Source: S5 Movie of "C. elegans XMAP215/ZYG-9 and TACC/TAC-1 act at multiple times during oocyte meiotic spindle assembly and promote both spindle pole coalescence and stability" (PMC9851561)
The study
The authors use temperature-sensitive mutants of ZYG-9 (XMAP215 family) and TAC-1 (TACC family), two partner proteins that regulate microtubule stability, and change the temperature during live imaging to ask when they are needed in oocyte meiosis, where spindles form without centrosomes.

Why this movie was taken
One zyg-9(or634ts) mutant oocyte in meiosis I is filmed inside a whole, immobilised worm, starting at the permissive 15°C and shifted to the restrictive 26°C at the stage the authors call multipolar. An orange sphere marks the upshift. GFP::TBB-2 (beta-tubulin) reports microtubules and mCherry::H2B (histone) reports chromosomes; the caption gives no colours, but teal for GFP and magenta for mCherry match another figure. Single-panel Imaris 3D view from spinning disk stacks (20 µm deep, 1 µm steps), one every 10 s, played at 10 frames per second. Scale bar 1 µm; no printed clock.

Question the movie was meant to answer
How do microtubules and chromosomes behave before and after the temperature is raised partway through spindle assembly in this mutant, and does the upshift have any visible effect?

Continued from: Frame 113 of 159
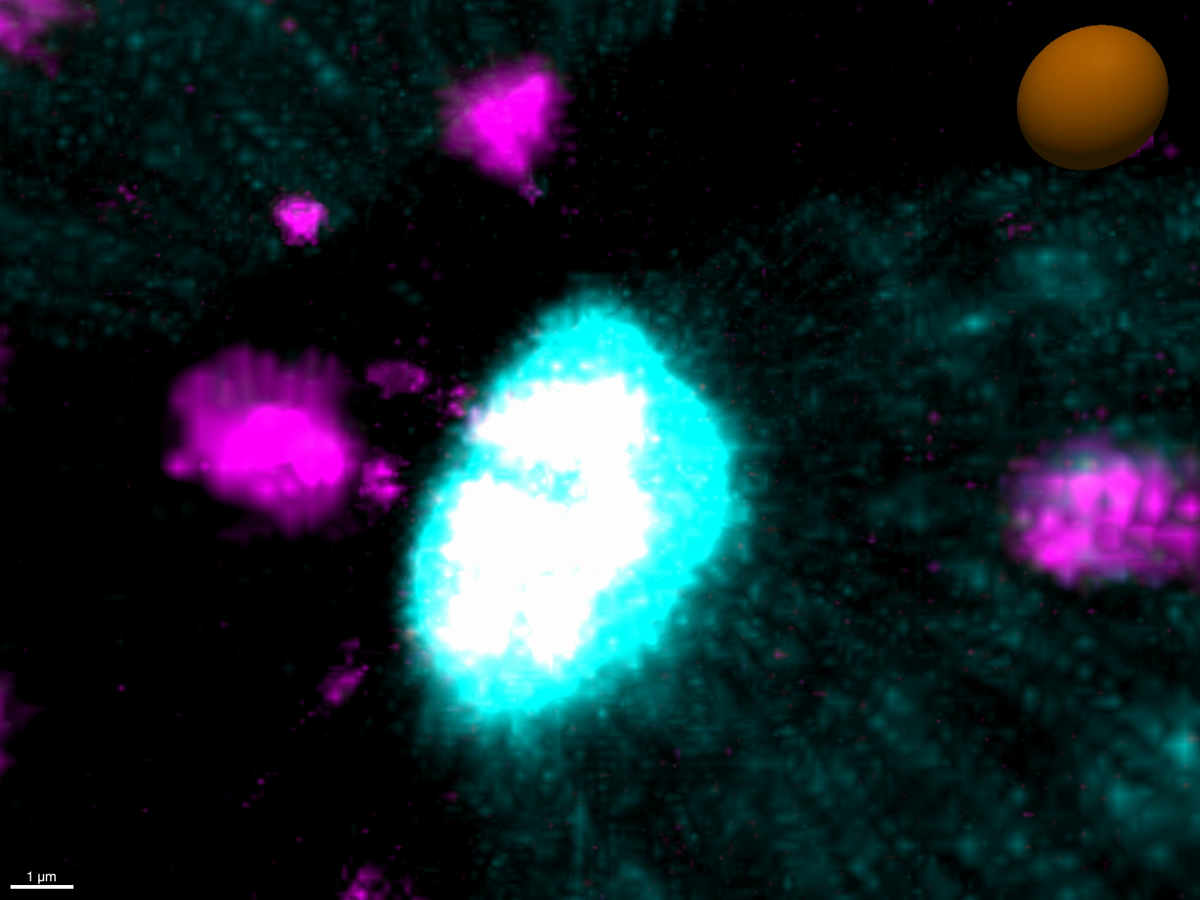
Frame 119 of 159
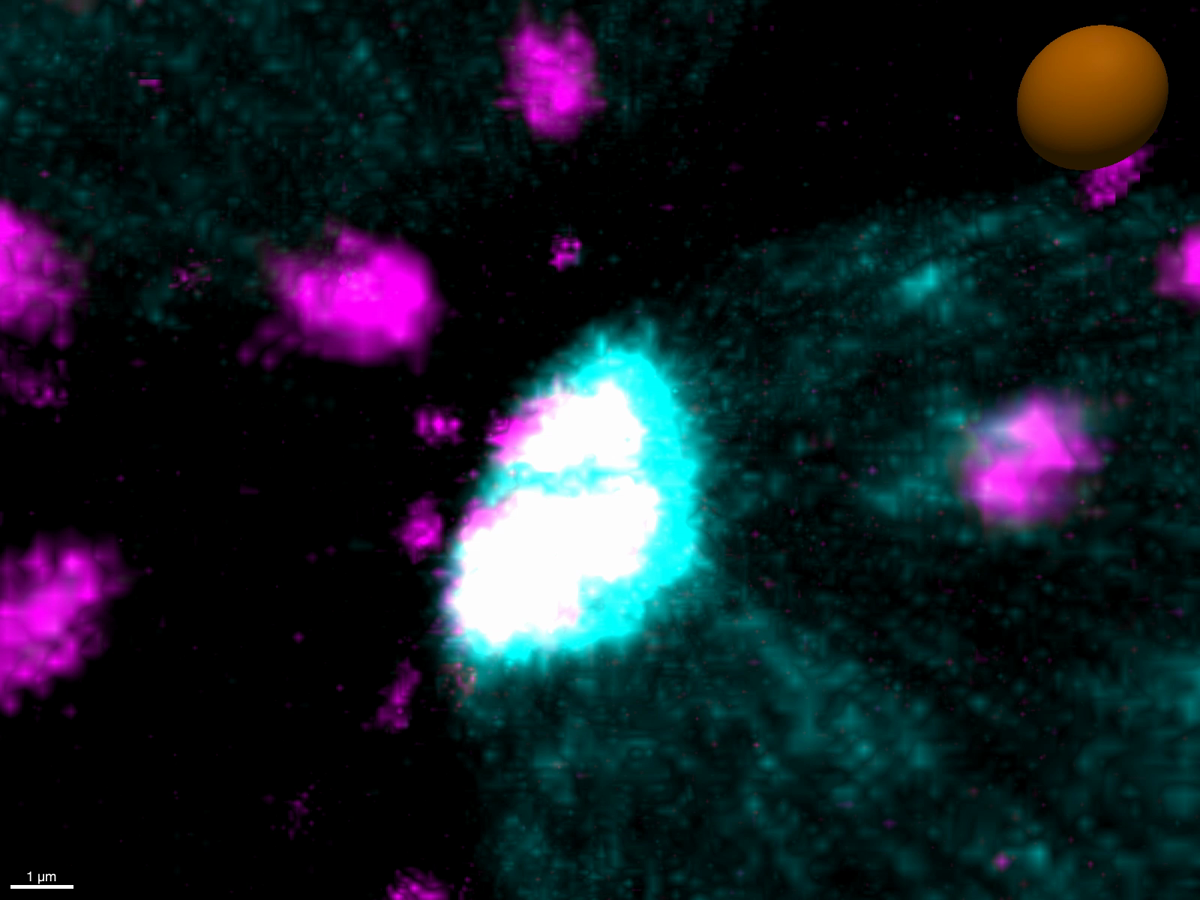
The spindle's chromosomes are resolving into two unequal groups while its microtubule coat becomes thinner and one-sided. The smaller bar of mCherry::H2B stays joined to the larger group for about 40 s, then a thin line of GFP::TBB-2 extends across the junction, nearly dividing them. Meanwhile, gaps inside the larger group fill in. The tubulin array shortens gradually, then faster in the last 20 s, from about 7 to under 6 µm, but the chromosome array stays about 4.5 µm long.

Tubulin also recedes from the side facing the edge of the oocyte's cytoplasm, leaving some histone uncovered there. Perhaps the spindle lies against the cortex with its microtubules mostly on the inner side. In wild type, spindles shorten at the cortex before anaphase, which could be starting here. However, the groups have not moved clearly apart, and neighbouring nuclei shift, especially in the last 20 s, so tilting could explain much of this. Chromosomes grouping unevenly in a poorly organised spindle after ZYG-9 loss is equally plausible. The blunt tip beyond the bar persists without sharpening, so two poles are still not established.

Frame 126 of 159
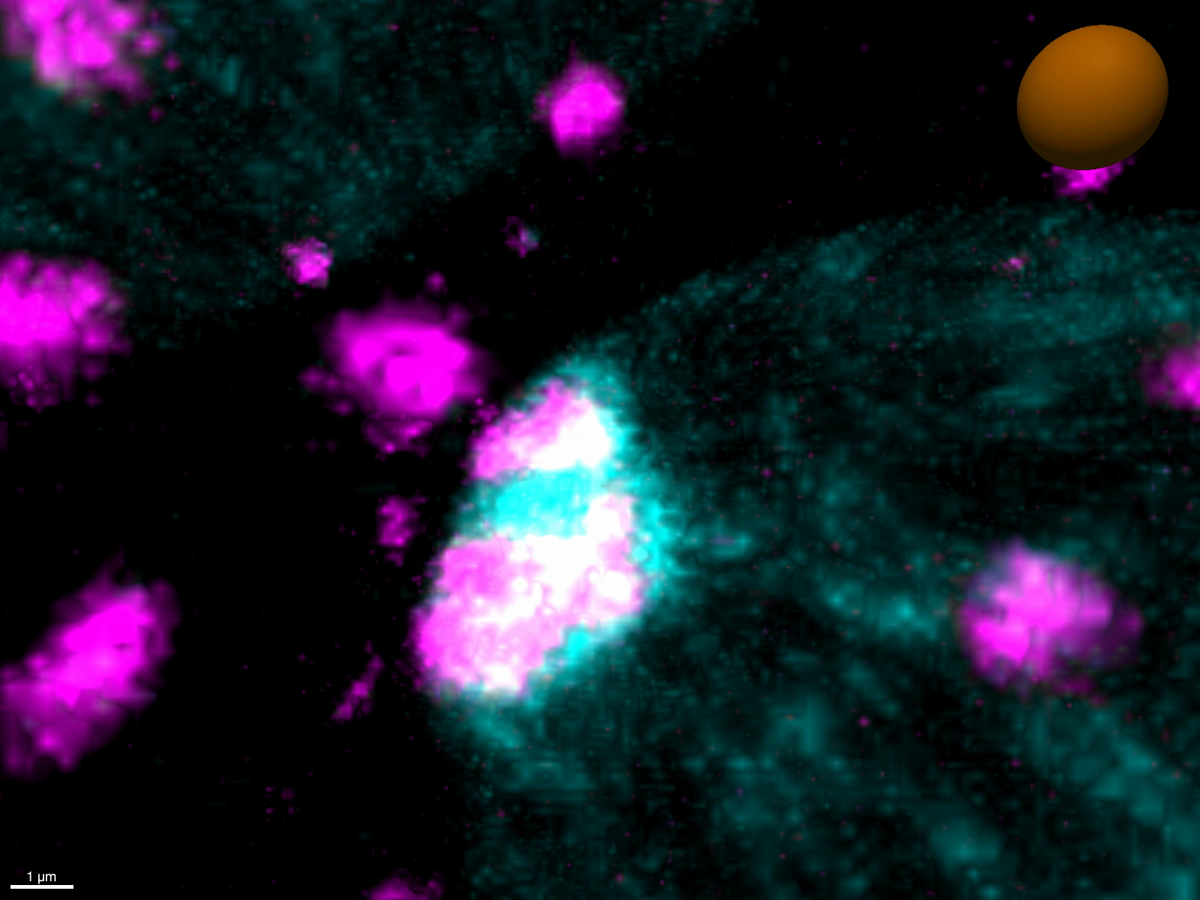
The oocyte is probably entering anaphase, with its chromosomes separating into two unequal groups as microtubules gather between them. The thin line of GFP::TBB-2 at the junction widens over 70 s into a band nearly 1 µm thick. The groups' centres move only modestly apart, from about 2 to 2.5 µm. Neighbouring nuclei jump back and forth while the gap grows fairly steadily, so tilting, which I favoured earlier, now looks unlikely to explain it alone.

Tubulin meanwhile thins around the outside, and histone becomes increasingly uncovered, especially in the larger group and on the side toward the cytoplasm's edge. In wild-type anaphase too, microtubules are lost near the poles and persist between the chromosomes, where they help push them apart (PMC5684144). That would let segregation begin here without two focused poles ever having been clear.

The larger group goes from about 2.5 to over three times the smaller group's histone area, and one lobe reaches toward the smaller group. Unequal segregation after ZYG-9 loss is possible, but overlap in projection and saturated signal could exaggerate the imbalance.

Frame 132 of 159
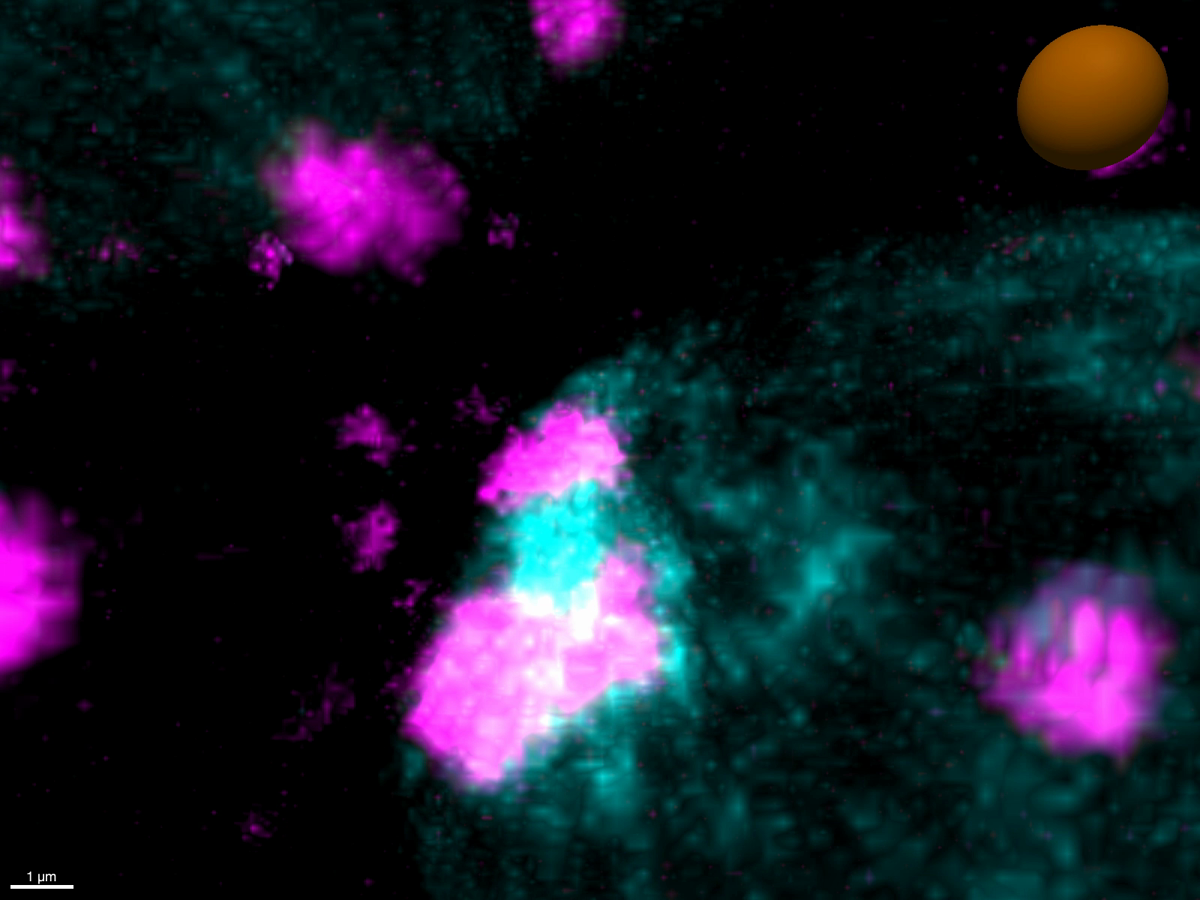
The oocyte is now clearly in anaphase: its two chromosome groups move apart while spindle microtubules become concentrated between them. The distance between the groups' centres grows from about 2.5 to 3.4 µm in 60 s. It rises slightly at first, stays near 2.7 µm, then jumps in the last 20 s. That jump coincides with movement of the neighbouring nuclei, so a changed view may exaggerate it.

The band of GFP::TBB-2 lengthens into a short column about 1.5 µm long, while tubulin largely disappears from the smaller group and thins around the larger one. This fits the loss of outer microtubules and growth of a central array, which in wild type helps push chromosomes apart. ZYG-9 loss after the upshift has therefore not prevented segregation, even without clear poles beforehand.

The larger group now has about four times the smaller group's histone area, with a lobe extending alongside the column. In the study's upshifted control oocyte the two sets differ only about 1.5-fold in area, so unequal partitioning or a lagging chromosome is plausible here, although projection and saturated signal could enlarge the difference. No polar body is visible.

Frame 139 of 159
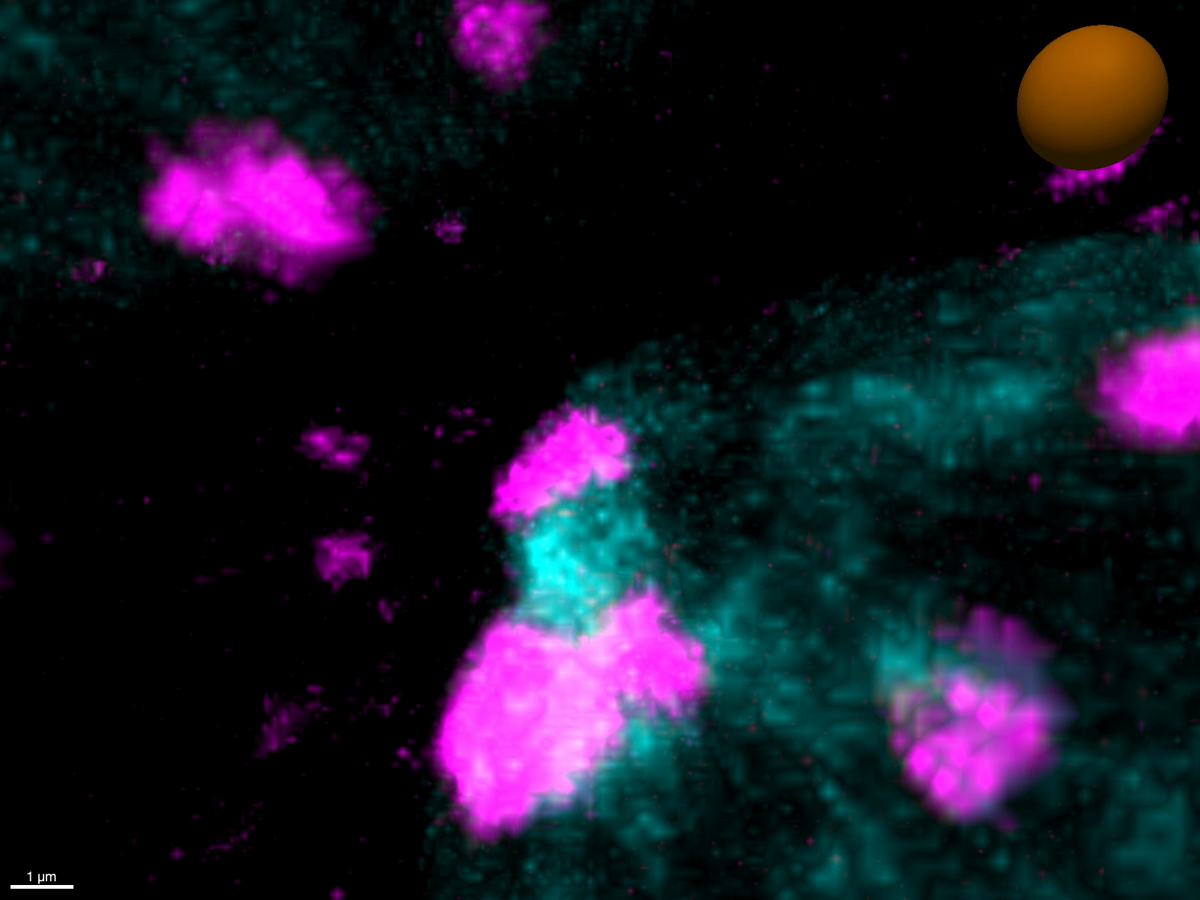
The oocyte continues anaphase, its chromosome groups moving further apart as the microtubules between them lengthen. Over 70 s the groups' centres separate from about 3.4 to 3.9 µm, and the GFP::TBB-2 column stretches from about 1.5 to 2 µm. Neighbouring nuclei shift erratically, one disappearing for a frame, while the column grows fairly steadily, so changing depth or tilt is unlikely to explain it all.

The column dims, especially along one side, and tubulin overlapping the larger group fades. Microtubules are probably being lost over the chromosomes while the central array slides apart or extends, as in wild-type anaphase, although bleaching could contribute.

The lobe of the larger group draws back from the column's flank, and its gap to the smaller group widens to roughly 1.5 µm. It does not keep pace with the main mass, however: the main mass recedes almost twice as far from the smaller group, and the neck joining it to the lobe narrows to about 1 µm. The lobe may therefore hold chromosomes that lag or face a different pole. The two groups remain very unequal, so unequal partitioning after ZYG-9 loss is still possible, but overlap in projection is not excluded. No polar body is visible.

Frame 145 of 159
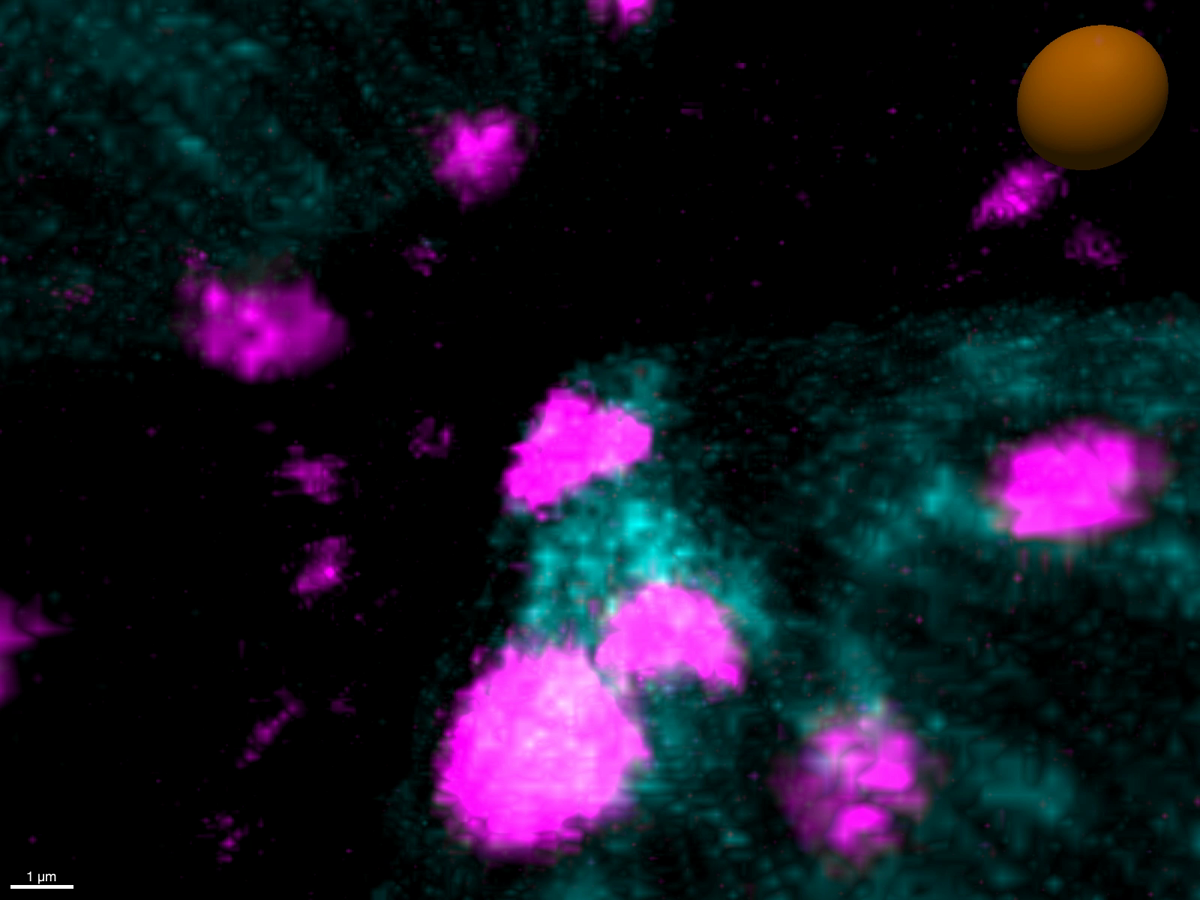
The oocyte's anaphase now looks three-way rather than two-way, because the lobe of the larger chromosome group is separating into a body of its own. The notch between them deepens from about 20 s, the neck narrows, and by 60 s at most a thin contact remains. The main mass moves from a little over 4 to nearly 5 µm from the smaller group, while the lobe stays near 3.4 µm, so the two no longer move together.

GFP::TBB-2 follows this geometry: over the last 30–40 s the column broadens into a dimmer fan reaching the lobe and the main mass, brightest toward the lobe. Little tubulin lies between those two, so their separation may not involve a central array of its own.

Segregation toward more than two sites would fit poles left unresolved after ZYG-9 loss, and half of the oocytes in an earlier ZYG-9 knockdown study formed three chromosome masses (PMC7328010). However, neighbouring nuclei shift strongly in the last 20 s, so tilting may exaggerate the split, and a lagging chromosome remains possible.

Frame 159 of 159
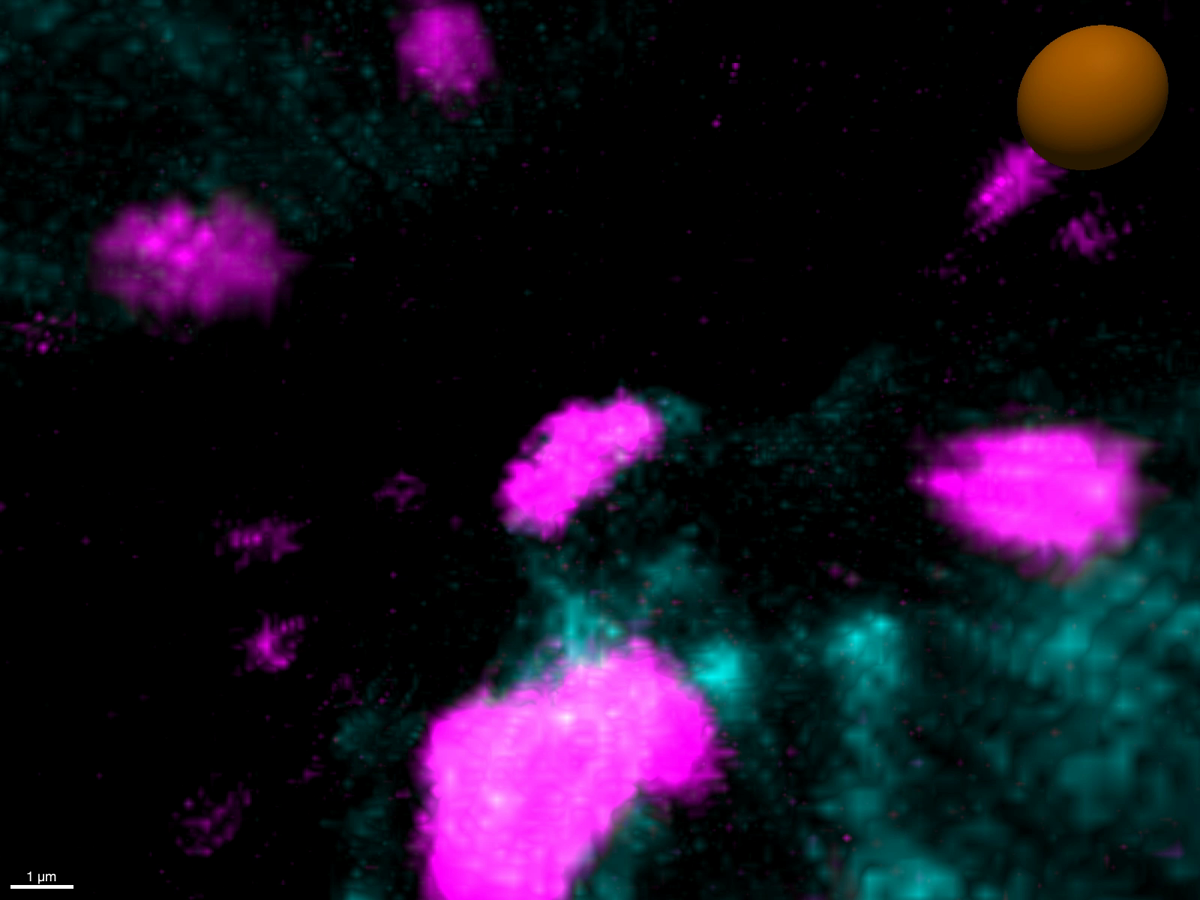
The oocyte ends the movie in late anaphase, its central microtubule array disassembling between a small chromosome group and a much larger, two-part one. The lobe stays separate, or nearly so, for about 50 s, then comes back into contact with the main mass by about 70 s. The contact widens to over 1 µm, yet a notch still marks the boundary almost to the end, so rejoining and overlap in this view cannot be told apart. Both parts move farther from the smaller group, the lobe from about 3.3 to just over 4 µm and the main mass from 4.8 to about 5.5 µm. GFP::TBB-2 fades first beside the smaller group, leaving a patch against the larger mass and finally wisps and a spot beside it. Microtubules are probably depolymerising as anaphase ends, though a darker background suggests depth also contributes.

The larger mass covers four to five times the smaller group's histone area. It grows by about a quarter while the smaller group does not shrink, so saturation or an overlapping nucleus must contribute and the true imbalance is unknown. Unequal, possibly three-way, partitioning remains plausible.

After the upshift, then, poles fused and split and were never clearly stable, yet chromosomes separated. ZYG-9 loss is a plausible cause, since the study's upshifted control oocyte formed two lasting poles and two similar chromosome sets, but these are single oocytes. No polar body is seen.

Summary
A C. elegans oocyte builds its spindle without centrosomes, so microtubules must organise their own poles and then separate homologous chromosomes. Here the bivalents began scattered over about 7 µm with only diffuse tubulin (0 min). A loose microtubule cage formed around them by 3.3 min. The upshift followed at about 3.8 min, and tubulin gathered into several masses within the next two minutes.

Two of the three poles fused briefly, leaving a two-ended array at about 7.4 min, then split and moved up to 5 µm apart by 8–9 min. They approached again and had merged by about 11 min, while the opposite end stayed broad. From about 14 min the array looked like a rounded mass with lobes, then a dense oval by 18 min, although turning of the oocyte and saturated signal probably hid some poles. No clear side-on metaphase plate appeared.

From about 20 min, microtubules accumulated between two unequal chromosome groups, whose centres separated from about 2 to nearly 4 µm by 23 min. By 24 min a lobe had parted from the larger group; it touched or overlapped it again by about 25 min. By 26 min the central array was largely disassembled. No polar body was seen.

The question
The movie answers this partly. Before the upshift, the oocyte formed a cage and its bivalents drew together (frames 1–21). Afterwards microtubules still accumulated and focused, but a merged pole split (frames 45–55) before merging again (frames 59–67), the other end stayed unresolved, and no stable bipolar spindle was seen (frames 68–119). Chromosomes nevertheless separated, unevenly (frames 126–159).

So a visible effect is likely: unstable poles without gross tubulin loss. The study's control oocyte upshifted at the same stage (S3 Movie) had two dominant poles about 2.5 min after the shift, kept them for several minutes, then separated two similar chromosome sets. A second zyg-9 mutant oocyte (S4 Movie) instead formed three tubulin masses and uneven chromosome groups. Earlier ZYG-9 knockdown also gave poles that fused and broke apart (PMC7328010). The limits are single oocytes, only about 30 s between my cage stage and the marker, and turning and saturation later on. The fused state here lasted about 20 s, so it was not an established bipolar spindle.

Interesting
1. A merged pole split and merged again on one side, while the opposite end stayed broad (frames 44–75). ZYG-9 may be needed less to gather microtubules than to keep merged poles together; removing it from finished spindles also splits poles (PMC9757581). Moderate confidence, since this is one oocyte seen in projection. Test by tracking ASPM-1 foci in 3D and counting splits in mutant and control oocytes given identical shifts.

2. Chromosomes separated although two stable poles were never clear, with tubulin growing between them as outer tubulin thinned (frames 119–139). Central microtubules, which push chromosomes apart in wild-type oocytes (PMC5684144), may drive segregation without well-formed poles. Moderate confidence, since poles may have been hidden. Test by cutting or depleting the central array in mutant oocytes with a labelled pole protein.

3. The chromosome groups were unequal, by two and a half to five times in histone area against about 1.5 in the shifted control, and a lobe parted to form a third body (frames 118–151). Unresolved poles could cause missegregation; half of ZYG-9 knockdown oocytes formed three masses (PMC7328010). Low to moderate confidence, because saturation, projection and a possible overlapping nucleus distort areas. Test by counting tagged chromosomes or kinetochores in unsaturated volumes, and by scoring polar body and pronuclear DNA.

